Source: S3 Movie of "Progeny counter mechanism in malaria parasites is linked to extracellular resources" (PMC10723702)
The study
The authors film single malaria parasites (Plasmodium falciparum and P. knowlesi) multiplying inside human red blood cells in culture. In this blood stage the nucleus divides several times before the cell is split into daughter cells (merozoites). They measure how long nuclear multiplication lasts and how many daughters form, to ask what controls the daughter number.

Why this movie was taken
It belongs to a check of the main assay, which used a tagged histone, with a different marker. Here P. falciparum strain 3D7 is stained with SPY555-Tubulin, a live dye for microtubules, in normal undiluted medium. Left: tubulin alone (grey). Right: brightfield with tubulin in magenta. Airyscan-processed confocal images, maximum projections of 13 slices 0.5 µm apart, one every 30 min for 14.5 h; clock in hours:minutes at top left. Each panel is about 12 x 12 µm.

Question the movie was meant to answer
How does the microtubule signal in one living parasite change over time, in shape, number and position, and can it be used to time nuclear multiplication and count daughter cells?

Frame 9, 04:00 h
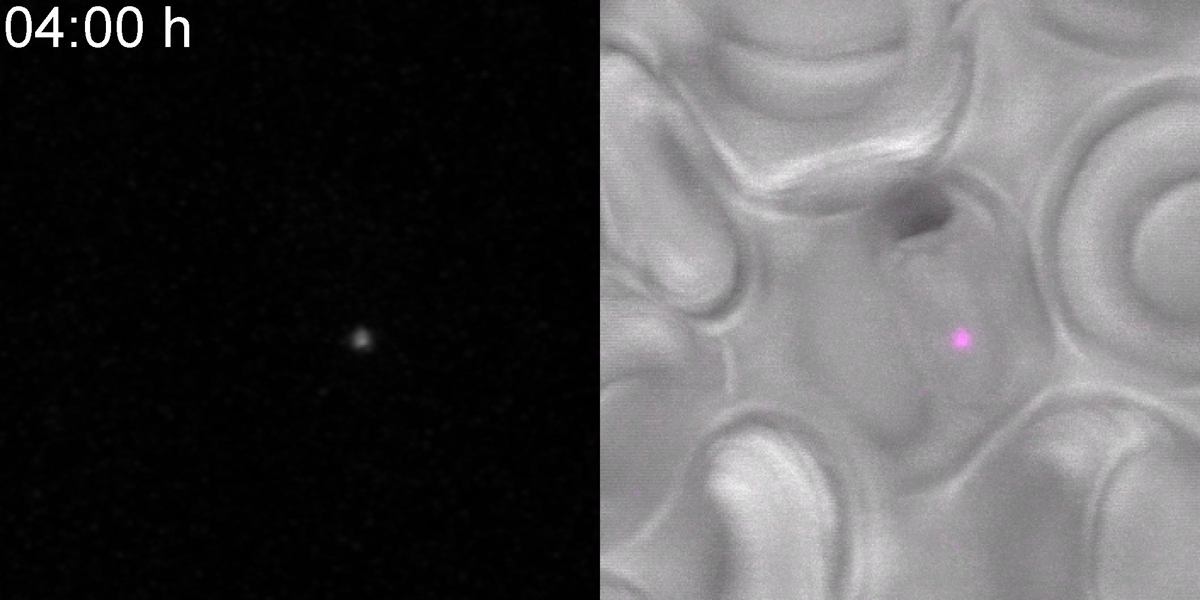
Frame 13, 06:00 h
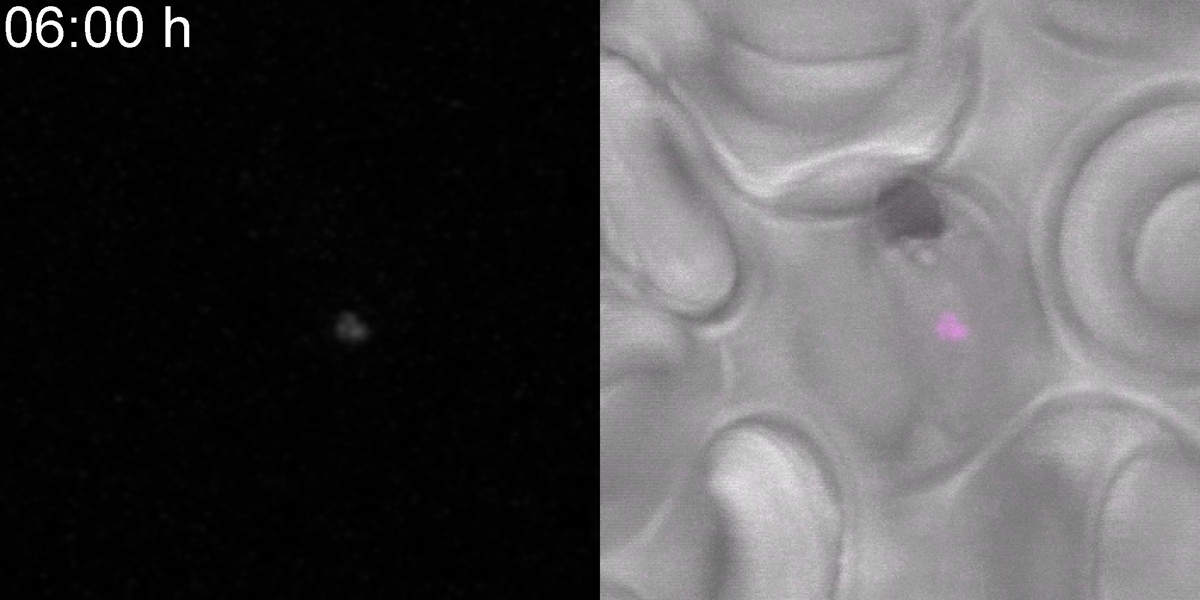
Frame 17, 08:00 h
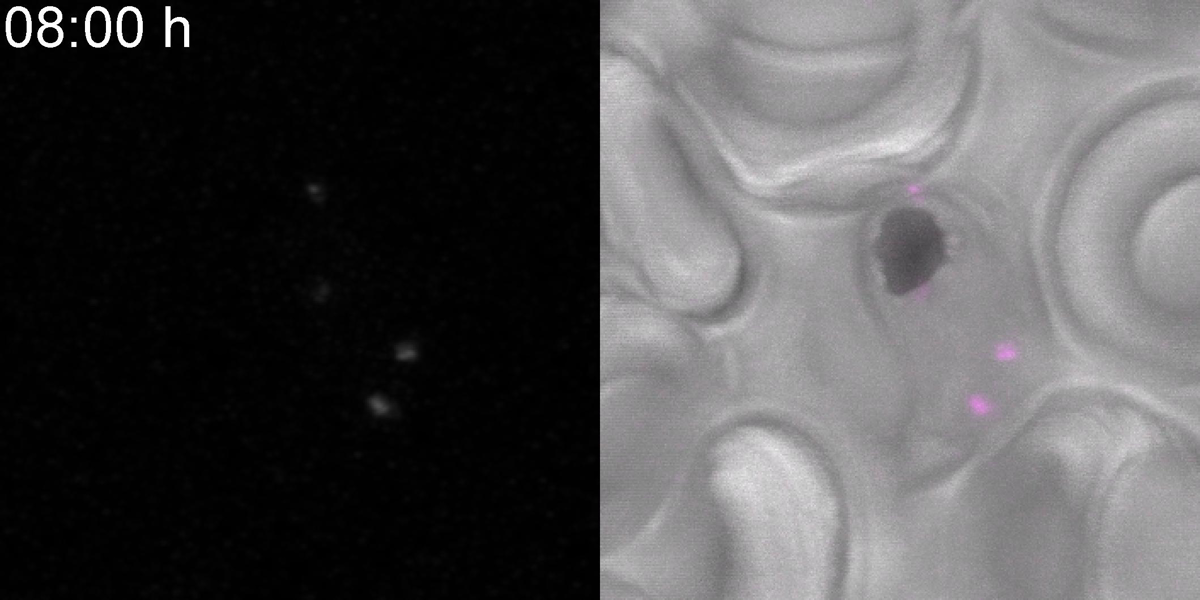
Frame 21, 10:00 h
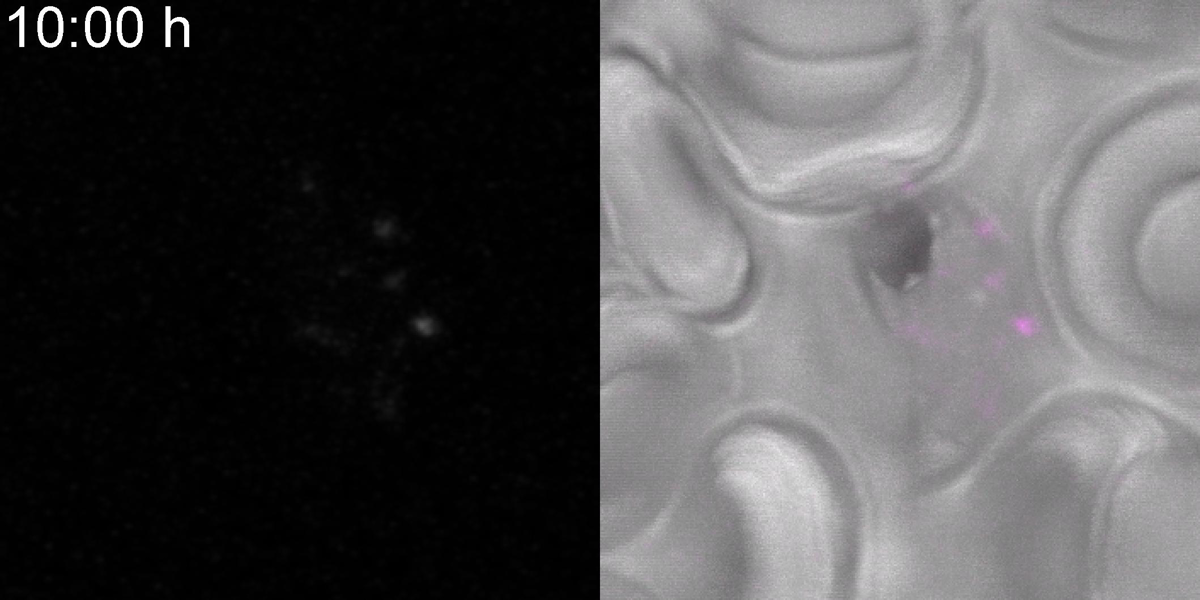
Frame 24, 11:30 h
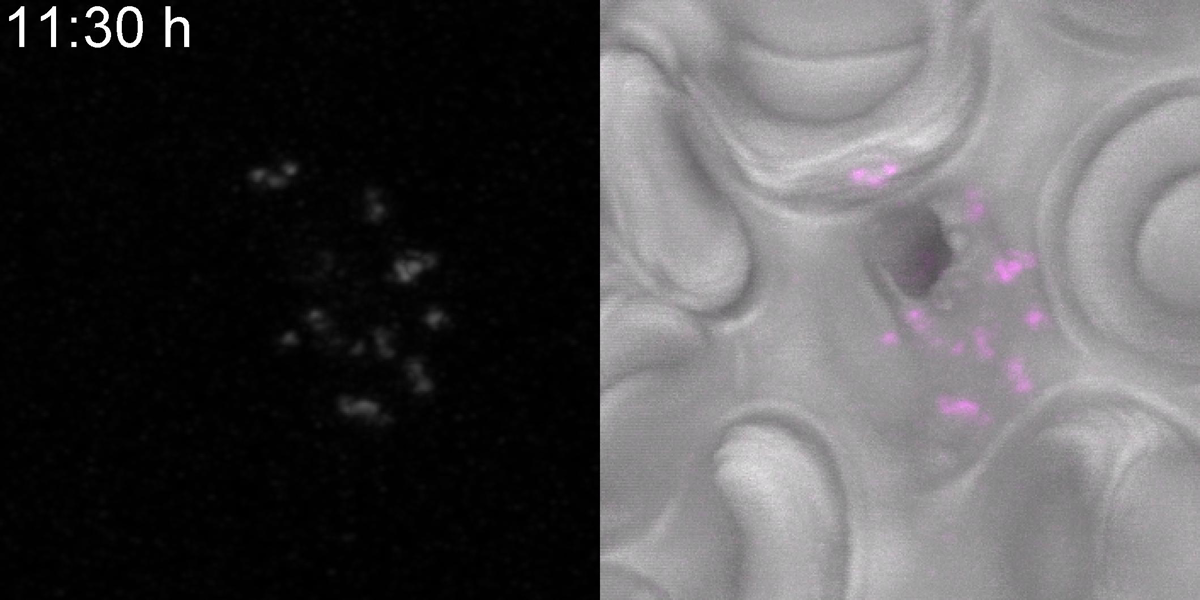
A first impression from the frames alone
Tubulin compacts and fades in a pulse of roughly 2 h, with site numbers near 1, 2 lobes, 4, about 7, then about 11 pairs. Seen: compact bright tubulin at 04:00 (one body), 06:30 (two lobes) and 08:30 (four foci), weakly at 09:30-10:00 (about six or seven), then at 12:00 (about ten or eleven pairs). It is dim or spread at 05:30, 07:30, 09:00 and 10:30. At 08:30 all four foci are compact, and by 09:00 all four have dimmed or lost that form, not only the one replaced by a line. Inference: nuclei may be fairly synchronous in the early rounds, lose phase around 09:30-10:30, then come together again. This weakens the notes' reading that only one nucleus elongated at 09:00. Total tubulin oscillation might time mitotic rounds better than focus number does. Established: blood-stage nuclear cycles are usually described as asynchronous. One cell at 30 min sampling can produce a false rhythm.

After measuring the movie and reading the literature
Malaria spindles brighten and fade together early on
In one filmed malaria parasite, the microtubule spots tightened and loosened three times, about two hours apart, with four spots once loosening together before falling out of step, as expected from published work on spindle cycles and nuclear timing.

During blood-stage multiplication each Plasmodium nucleus forms a spreading fan of microtubules, collapses it into a compact spindle, stretches it and divides. The first reader proposed that all spindles in this cell pulse about every two hours.

First, the limits. This is one cell. No other movie has tubulin (0 of 4), no marker shows nuclei or their phase, and the rhythm test is equivocal: autocorrelation beats 95-98% of surrogates, spectral concentration does not.

What is seen: peak tubulin is high at 4:00, 6:30 and 8:00-8:30 and low between, well above noise and without a focus or scaling change. Area moves the opposite way. Total signal mostly does not: the stretched line at 7:00 holds more than the bright body at 6:30. Tubulin mainly spreads rather than disappears, so total intensity is a poor clock. The first two pulses involve a single body and cannot show synchrony between nuclei.

The strongest evidence is one event. Between 8:30 and 9:00, 4 of 4 foci leave the compact state: one gives way to a long line and three lose 70-87% of their local signal, whatever circle is used. About seven foci follow at 9:30. In a toy model such a step is rare for independent nuclei (about 1.5% per cycle) and common only if nuclei lie within roughly a quarter hour. It was chosen after looking, though, and foci already differed in brightness.

At 10:00 just one of seven foci is bright, so phase is being lost. The proposed return to phase at 12:00 fails: signal climbs without a trough into segmentation.

Nuclear movies disagree: sisters divide within about 30 min in S4, but clearly apart in S5, in diluted medium.

The paper shows stills of this cell in S3A and reuses only duration and merozoite number in S3C-F, Fig 2 and S5 Fig. The tubulin cycle is published in PMC8473725 and PMC10470535. Partial early synchrony, lost after four nuclei, is in PMC13408688, which also saw more synchronous nuclei on an Airyscan microscope and blamed likely phototoxicity. Whether that applies here is untested.

One loose end: four foci appear 30 min after the elongation the paper treats as first, faster than nuclear movies suggest. A missed earlier division is possible (about 25%), but the equal-band comparison of the two lines weakened it.

Verdict: a real early pulse and one near-simultaneous change in a single cell, explained by known biology. A two-hour clock and late re-synchronisation are not established.

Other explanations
1. Chance alignment of independent nuclei, made rhythmic by 30 min sampling. For: three pulses, spectral test not significant, one event. Before the four-focus stage there is only one bright body, so the first two pulses say nothing about synchrony between nuclei. Against: 4 of 4 change together, about 1.5% per cycle if independent. About 15% for the four-focus event; about 70% for the 10:00 maximum, which is one focus.
2. Focus, staining or exposure change. For: 7:30 is dim overall (38k). Against: 6 um z-projection, steady background and sharpness, area rises as peak falls. About 4%.
3. Imaging stress increases synchrony. For: PMC13408688. Untested here, no dose control. Could add to the main account; about 35% that it contributes.
4. A fourth, re-synchronised pulse at 12:00. Against: no following trough, signal climbs into segmentation; PMC7302870 finds the final division asynchronous. About 10%.

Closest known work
Nearest for the tubulin cycle: PMC8473725 (opened), 36 live cells with SPY555-tubulin and centrin, 5 min: hemispindle, collapse, extension, then hemispindles that collapse again; first-round stages longest; second and third elongations frequently asynchronous.
Nearest for synchrony: PMC13408688 (opened), 26 parasites with PCNA1: partial synchrony at two nuclei, a gap after, no distinct gap after four; more synchronous and slower on an Airyscan microscope.
PMC10470535 (opened): SPY650-tubulin with PCNA1; compaction coincides with S-phase onset, focal signal appears to grow, hemispindles reappear in sisters.
PMC9980825 (opened): review of asynchronous cycles.
PMC7302870 (opened): final nuclear division asynchronous.
LEFT AS NEW: only the whole-cell readout (peak and area anti-phased, total not) and one synchronous event at four foci in a single tubulin cell; no new principle.

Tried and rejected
Total tubulin as a clock: no clear rhythm. Fixed 2 h period: intervals shorten, spectral test not significant. Pulse at 12:00: no trough. Focus, bleaching, scaling or duplicate-frame artefact: rejected. Fully independent-phase null replaced by one with shared phase; its parameters (2 h cycle, 1-1.25 h compact) are assumed. An earlier estimate that the 7:00 line had 2.5 times the signal of the 9:00 line mixed two measures; equal bands give 1.6. Otsu nuclear counts failed. One targeted search for a periodic tubulin signal found nothing relevant, weak evidence of absence.

